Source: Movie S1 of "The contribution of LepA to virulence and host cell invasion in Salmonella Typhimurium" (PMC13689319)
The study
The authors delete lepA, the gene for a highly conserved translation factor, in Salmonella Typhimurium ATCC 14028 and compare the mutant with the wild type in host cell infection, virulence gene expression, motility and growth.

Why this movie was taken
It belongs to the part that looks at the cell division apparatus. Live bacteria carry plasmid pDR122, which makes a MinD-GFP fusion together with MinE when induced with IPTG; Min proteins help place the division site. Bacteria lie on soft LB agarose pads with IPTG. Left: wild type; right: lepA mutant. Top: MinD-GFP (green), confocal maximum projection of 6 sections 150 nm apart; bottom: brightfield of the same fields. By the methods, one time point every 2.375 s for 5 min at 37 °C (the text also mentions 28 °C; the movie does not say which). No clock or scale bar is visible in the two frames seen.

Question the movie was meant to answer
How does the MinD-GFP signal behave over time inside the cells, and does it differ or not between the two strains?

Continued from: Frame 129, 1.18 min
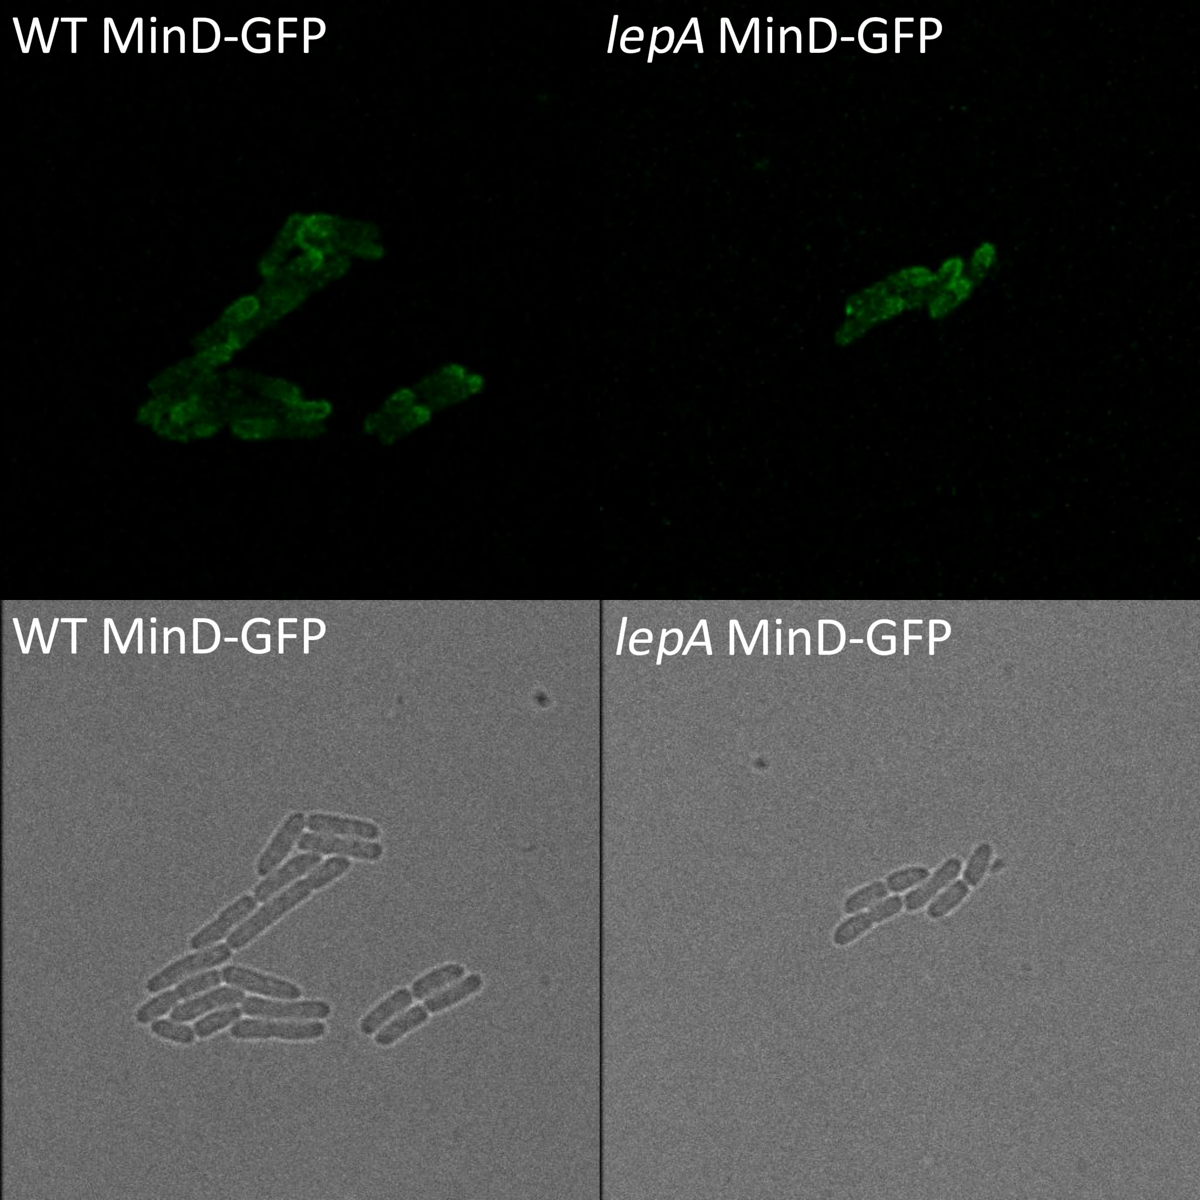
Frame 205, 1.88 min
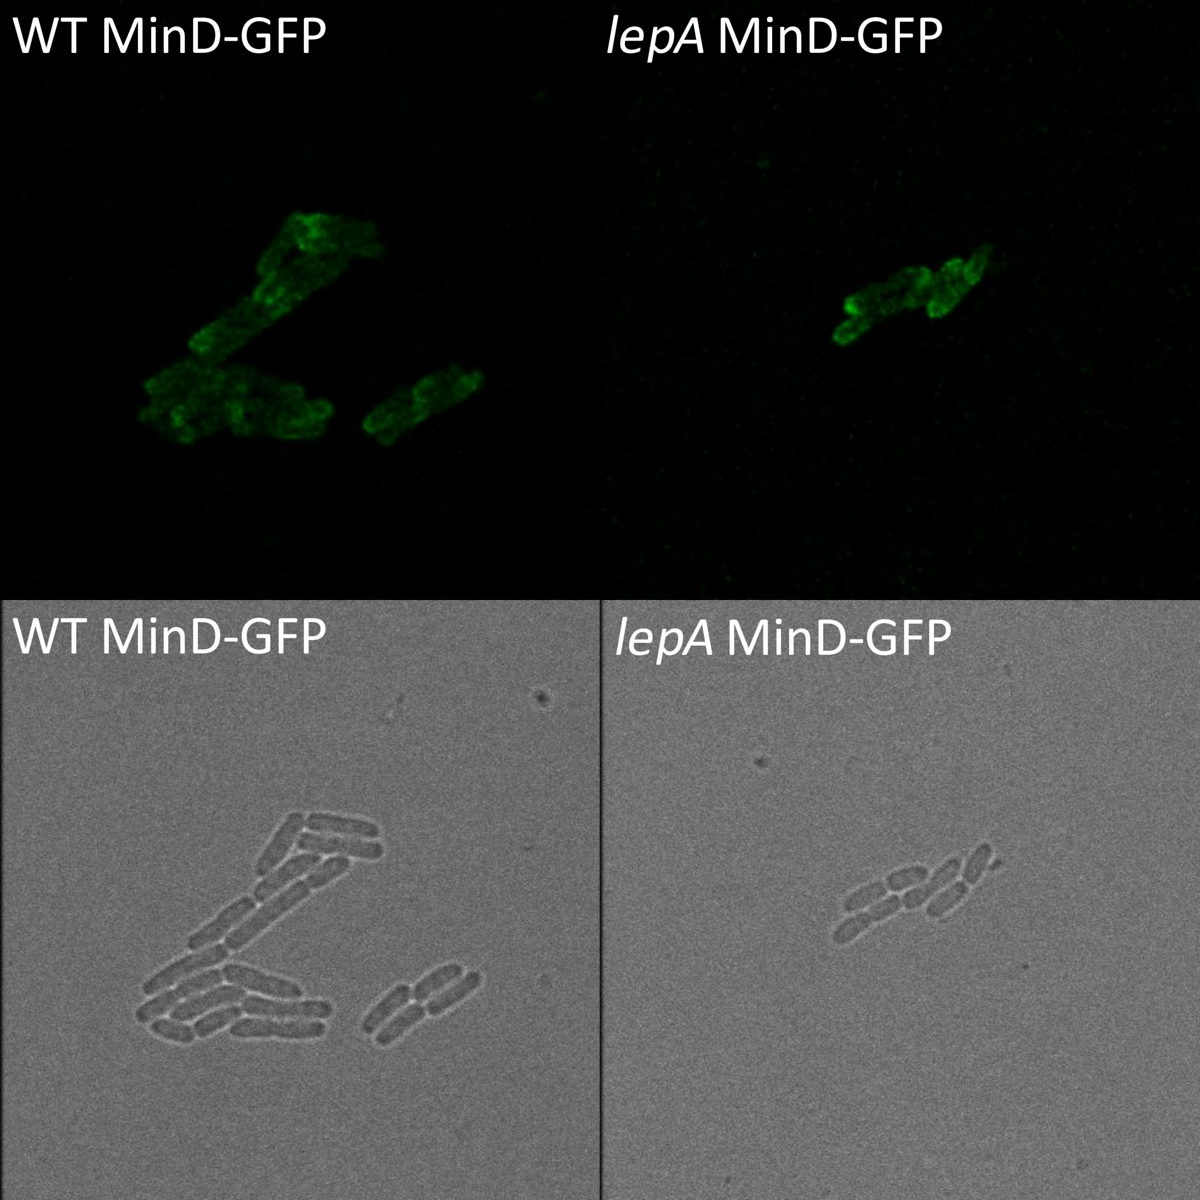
Two mutant cells have probably become separate compartments. In the end-to-end pair, the swaps in which one cell filled as the other emptied shrink over this interval and have nearly vanished by now. Instead, each cell moves MinD between its own septal end and its own outer pole, and both outer poles now carry caps. Work on *E. coli* reports a comparable change around septum closure (PMC4446092). The simplest reading is that this septum has closed or become too narrow for quick exchange, although a paired oscillation through a slim opening could look similar. The bright gap between the cells in the unlabelled image has also grown clearer, so cytokinesis is proceeding without LepA.

The constricted mutant rod still works as one oscillator: its outer half dims as its inner half fills, then refills, so its septum is probably still open. The outermost rod fills and empties its tip as before.

In the wild type, the upper pair of parallel rods moves MinD from the inner ends to the far ends and back in roughly 18–19 s, and a rod in the connecting chain refills its lower pole after about 18 s. Between far-end caps, the lower rods carry MinD along the side walls of their inner halves, so the zone is a membrane coat reaching toward midcell rather than a polar dot.

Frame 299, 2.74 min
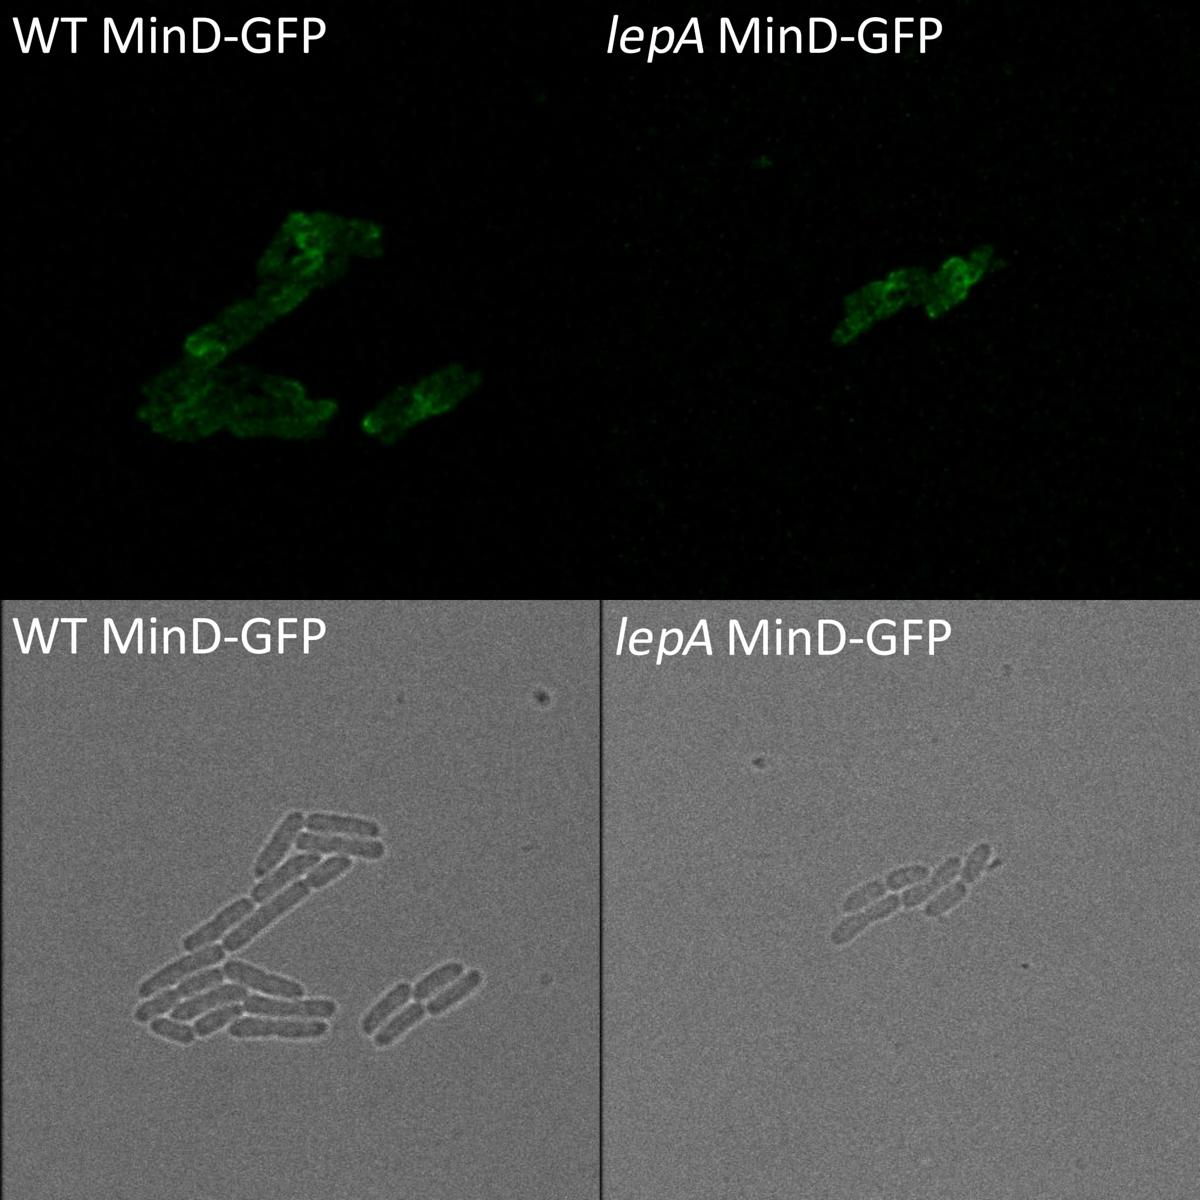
The Min oscillator keeps its rhythm about three cycles on. MinD still forms caps and clears from them, with no obvious fading that would suggest the pool is running out. In the wild type, the lower parallel rods hold far-end caps, switch to a coat over their inner halves within a few seconds, and are starting to refill their far ends by now, roughly 18–19 s per round trip. The upper rods keep the same pace in other phases and are no longer in step with each other: one still caps its far end while MinD in its partner is already back at the inner end. The lower pole of a rod in the chain empties and refills on a similar schedule.

In the group of four, one side-by-side pair is in opposition: one rod fills its outer tip while its partner's outer tip is dim, then the partner refills. Neighbours thus drift in and out of step, as expected of uncoupled cells.

In the mutant, the outermost rod fills its outer tip for several seconds and clears it again. The end-to-end pair keeps its new pattern, each cell cycling MinD between its own two ends with almost no whole-cell swapping, so the separation seen earlier has lasted. MinE-driven release and rebinding therefore remain sustained without LepA, and continue on both sides of a new septum.

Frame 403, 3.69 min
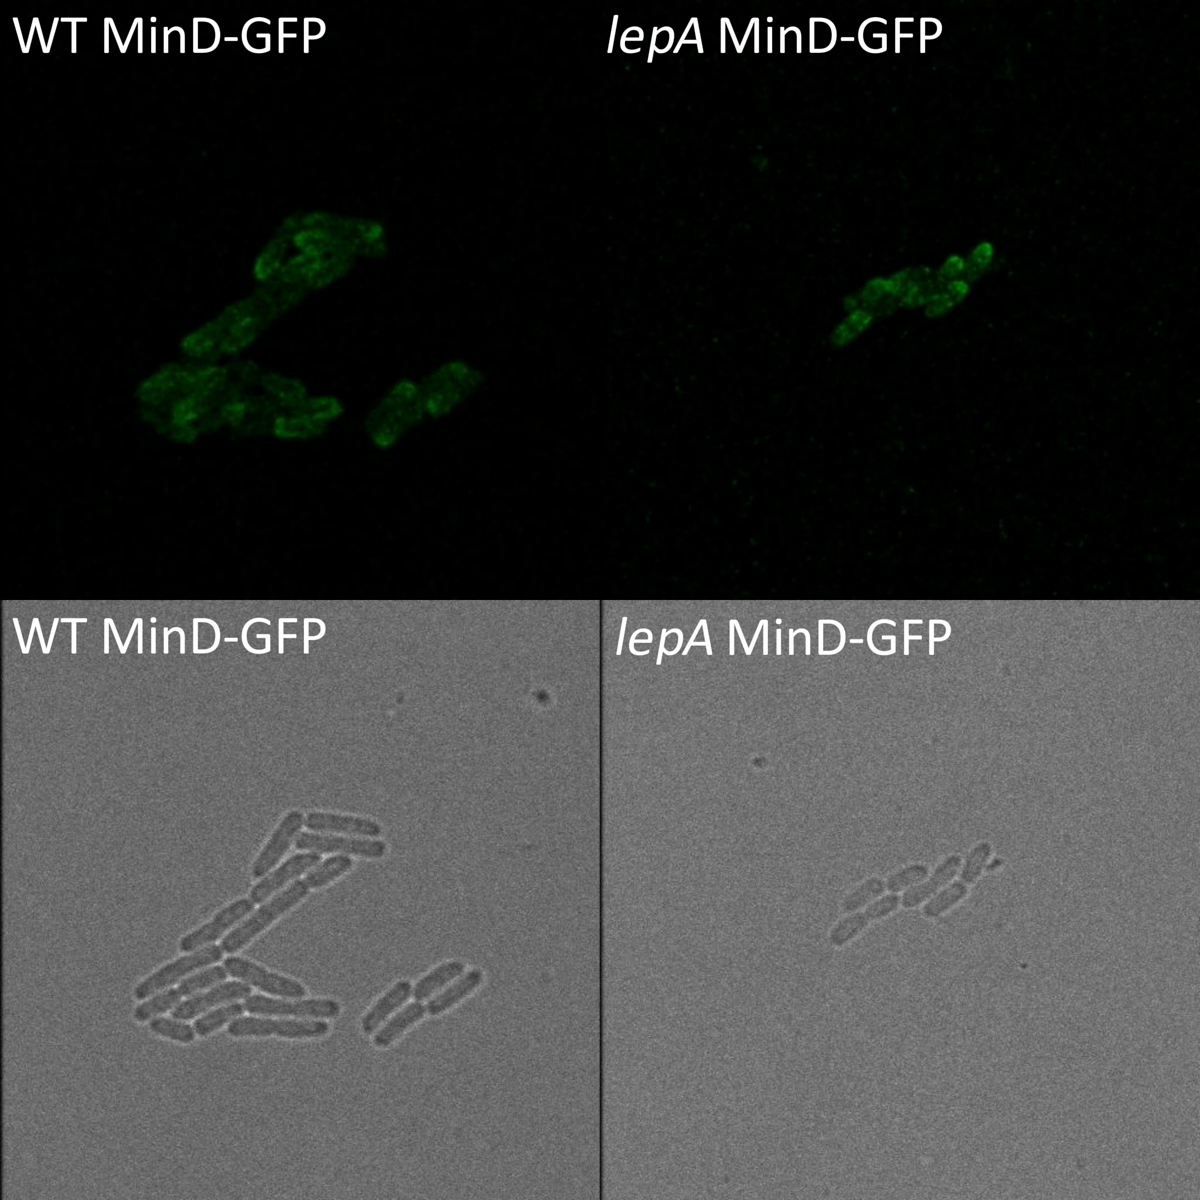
Division advances in both strains while the Min oscillator keeps its rhythm nearly four minutes in. In the mutant, the lower constricted rod now looks like two short cells separated by a clear cleft. The focus is drifting and the other mutant outlines are getting fainter, yet this cleft has grown brighter, so the constriction has probably deepened. Its two halves still swap MinD almost completely, the outer half emptying as the inner half fills, now with MinD along its sides and near the cleft. They therefore probably still share cytoplasm through a narrow opening, unlike the end-to-end pair, where exchange has ceased.

In the wild type, the gap between the long and short parts of the longest chain rod has become a bright line. The short part nevertheless still fills and empties as a whole, in antiphase with the long part, so MinD probably still passes between them. The lowest of the parallel rods is beginning to show a notch near its middle.

These lower parallel rods lose their far-end caps, coat their inner halves and reload the far halves in about 17–19 s, matching earlier cycles. The mutant's outermost tip clears and refills in about 17 s. Neither strain shows obvious slowing, so LepA is not needed to sustain the oscillation, and septation can progress without it.

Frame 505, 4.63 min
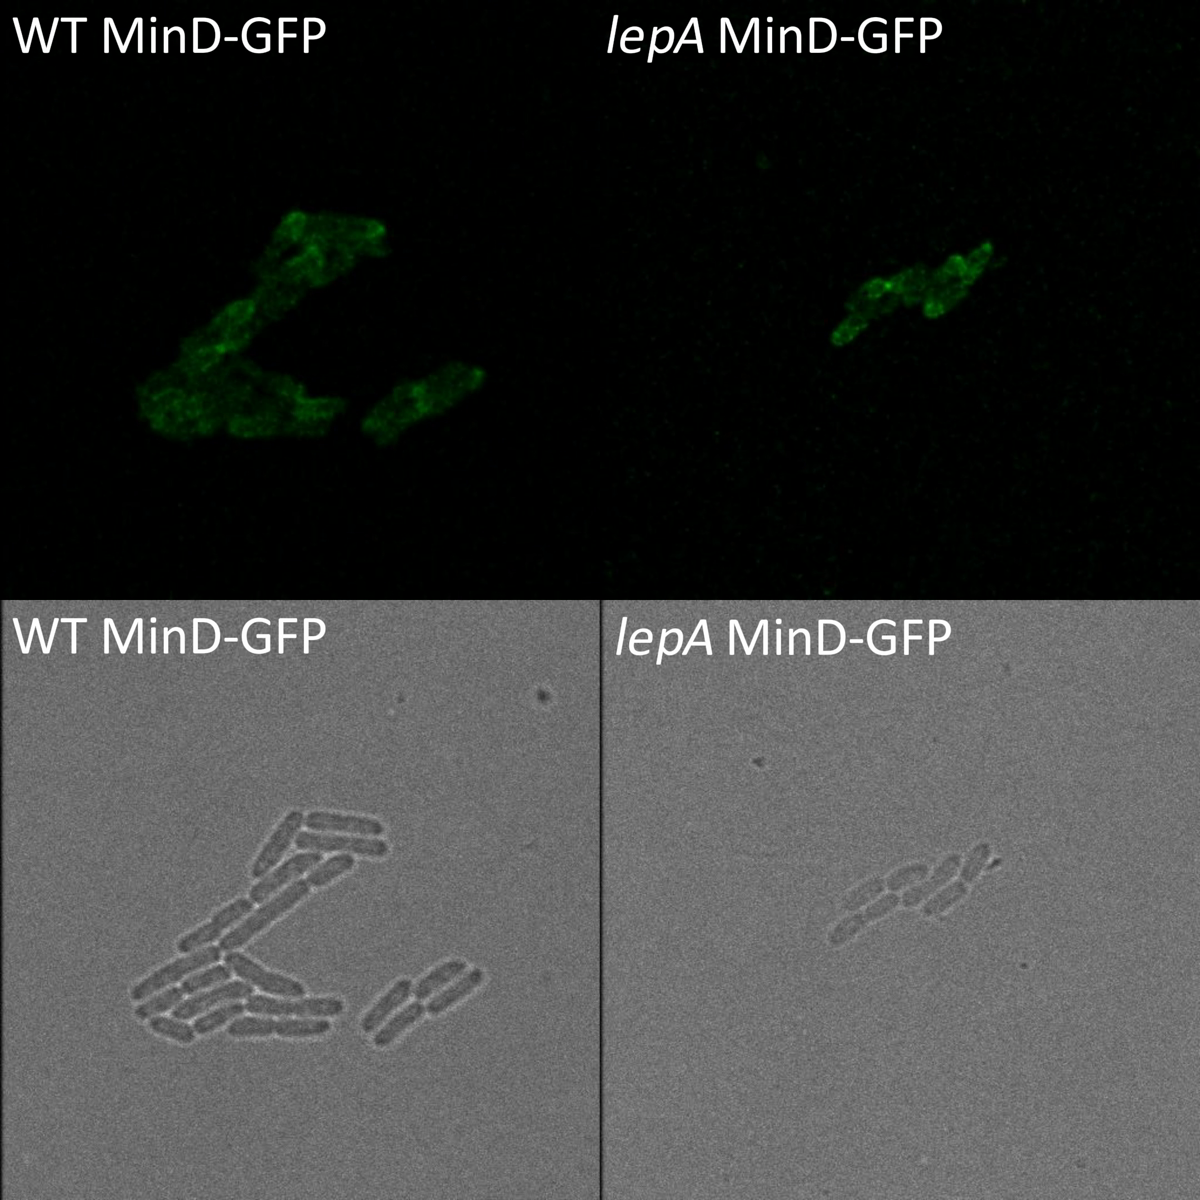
A wild-type septum has now probably closed, and Min follows at once. Until about 4.0 min, the short end of the longest chain rod filled and emptied as a whole, in antiphase with its long partner. From about 4.1 min it instead sends MinD back and forth between its own outer pole and its septal end, and whole-cell exchange fades. This is the same change that the mutant's end-to-end pair made earlier, so each daughter probably inherits enough MinD and MinE to restart its own oscillator within about one cycle, with or without LepA.

The notch near the middle of the lowest parallel wild-type rod has deepened, so envelope constriction is probably under way there. Its two halves still swap MinD almost completely, so that septum is probably still open.

Elsewhere in the wild type, a chain rod sends MinD from its upper end to its lower pole and back in about 17 s, and the group of four keeps a similar rhythm. In the mutant, the outer half of the constricted rod empties and refills in roughly 16–19 s, again in alternation with its inner half, which overlaps the wild-type range. Neither strain stalls, so MinE-driven release and rebinding evidently do not require LepA, although a small difference in period would need measurements from many cells.

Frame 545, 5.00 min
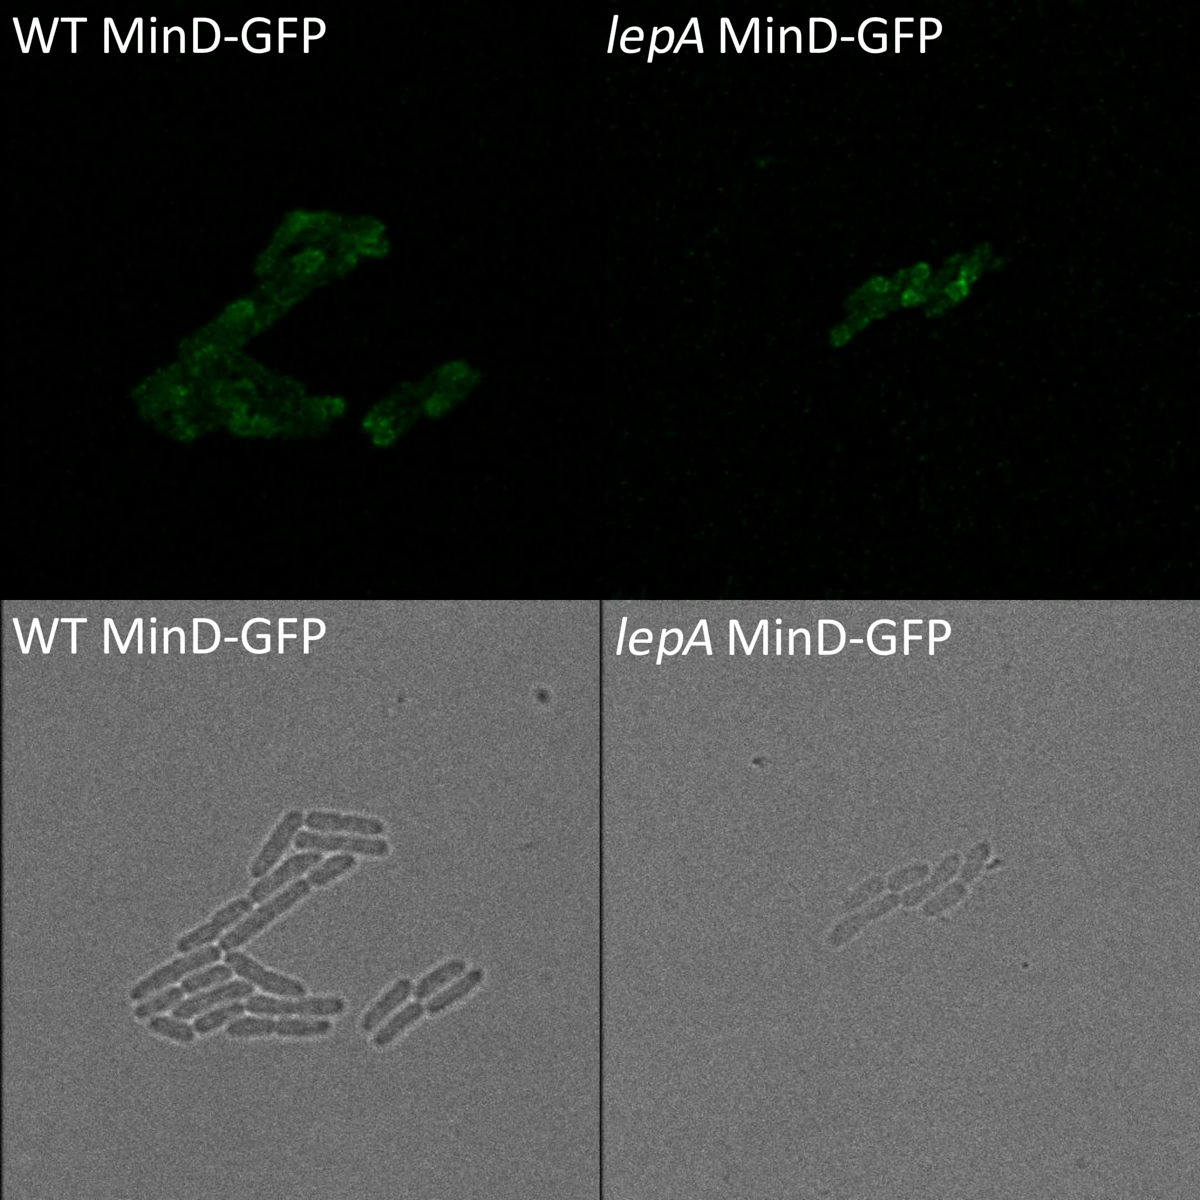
The Min oscillator completes another cycle and is still running when the recording ends. In the wild-type group of four, the lower pair loads MinD at its outer tips, moves it to the inner ends where the rods meet, and refills the outer tips within about 15–18 s. In the recently separated short chain cell, MinD fills the septal end and then returns to the outer pole, so the new daughter keeps its own rhythm. In the mutant, the outermost rod clears its outer tip while signal builds further inward, so MinD release and rebinding continue without LepA.

The cleft in the mutant's lower rod is harder to see at this instant because that field has drifted out of focus, but it persists over the last half minute and has not reopened. The rod's halves still alternate, so the septum is probably narrow rather than closed.

Over five minutes, neither strain's oscillation stalls or differs obviously in pace. Individual round trips span about 15–19 s in the wild type and 17–20 s in the mutant, which overlap. LepA is thus dispensable for oscillation of plasmid-expressed MinD-GFP with MinE, and for its continuation as cells divide; native Min levels and small period differences remain untested.

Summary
The Min system works as a self-sustaining oscillator. In *E. coli*, ATP-bound MinD coats one end of the inner membrane with the division inhibitor MinC, MinE releases it, and it rebinds at the other end, so inhibition is lowest on average at midcell. Here MinD-GFP was unevenly placed at 0.00 min and moved within seconds in both strains. Wild-type rods reached the opposite ends by about 0.15 min and returned by 0.31 min. Round trips then continued to 5.00 min, about 15–19 s in wild-type rods and 17–20 s in mutant rods, each with its own pace, so neighbours drifted in and out of step. The oscillator also followed division. A mutant end-to-end pair first swapped MinD wholesale as one pool; between about 1.1 and 1.9 min each cell took up its own end-to-end cycle. The short end of a wild-type chain rod made the same change at about 4.1 min. Constrictions deepened in another mutant rod and another wild-type rod, whose halves still exchanged MinD to the end.

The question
MinD-GFP oscillates from end to end in both strains throughout the recording, forming caps or side-wall coats that clear and refill, with no obvious difference in pattern. The frames from 0.00 to 0.31 min show full trips in both, and separate rods of both strains keep cycling to 5.00 min. The movie answers clearly that oscillation does not require LepA. It answers only partly whether the strains match: periods overlap, but there is one field per strain, only six mutant rods at the start, sampling every 2.4 s, and plasmid-supplied MinD and MinE, which could mask altered native levels.

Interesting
1. Min reports when daughters stop sharing cytoplasm. One sibling pair in each strain changed from whole-cell swapping to separate end-to-end cycles, as reported around septum closure in *E. coli* (PMC4446092). I am fairly confident of the change, less so that the septum was fully sealed, because a paired oscillation through a narrow opening could look alike. Bleaching one sibling, with a membrane dye marking the septum, would test this.

2. Neighbouring wild-type rods drift in phase because their periods differ: two touching rods ran at about 17 and 15 s. Length alone may not explain this; the MinE-to-MinD ratio may also vary between cells carrying the plasmid. Confidence is high for the drift, low for the cause. Tracking isolated cells while measuring length and both proteins would test it.

3. The wild-type groups' fluorescent footprint grew about 12% in five minutes, whereas the mutant group's hardly changed, although two mutant rods lengthened by about a tenth. Loss of LepA may slow growth, but the mutant field drifted out of focus, so confidence is low. Growth rates of many cells held in focus, with *lepA* complementation and without the Min plasmid, would test it.

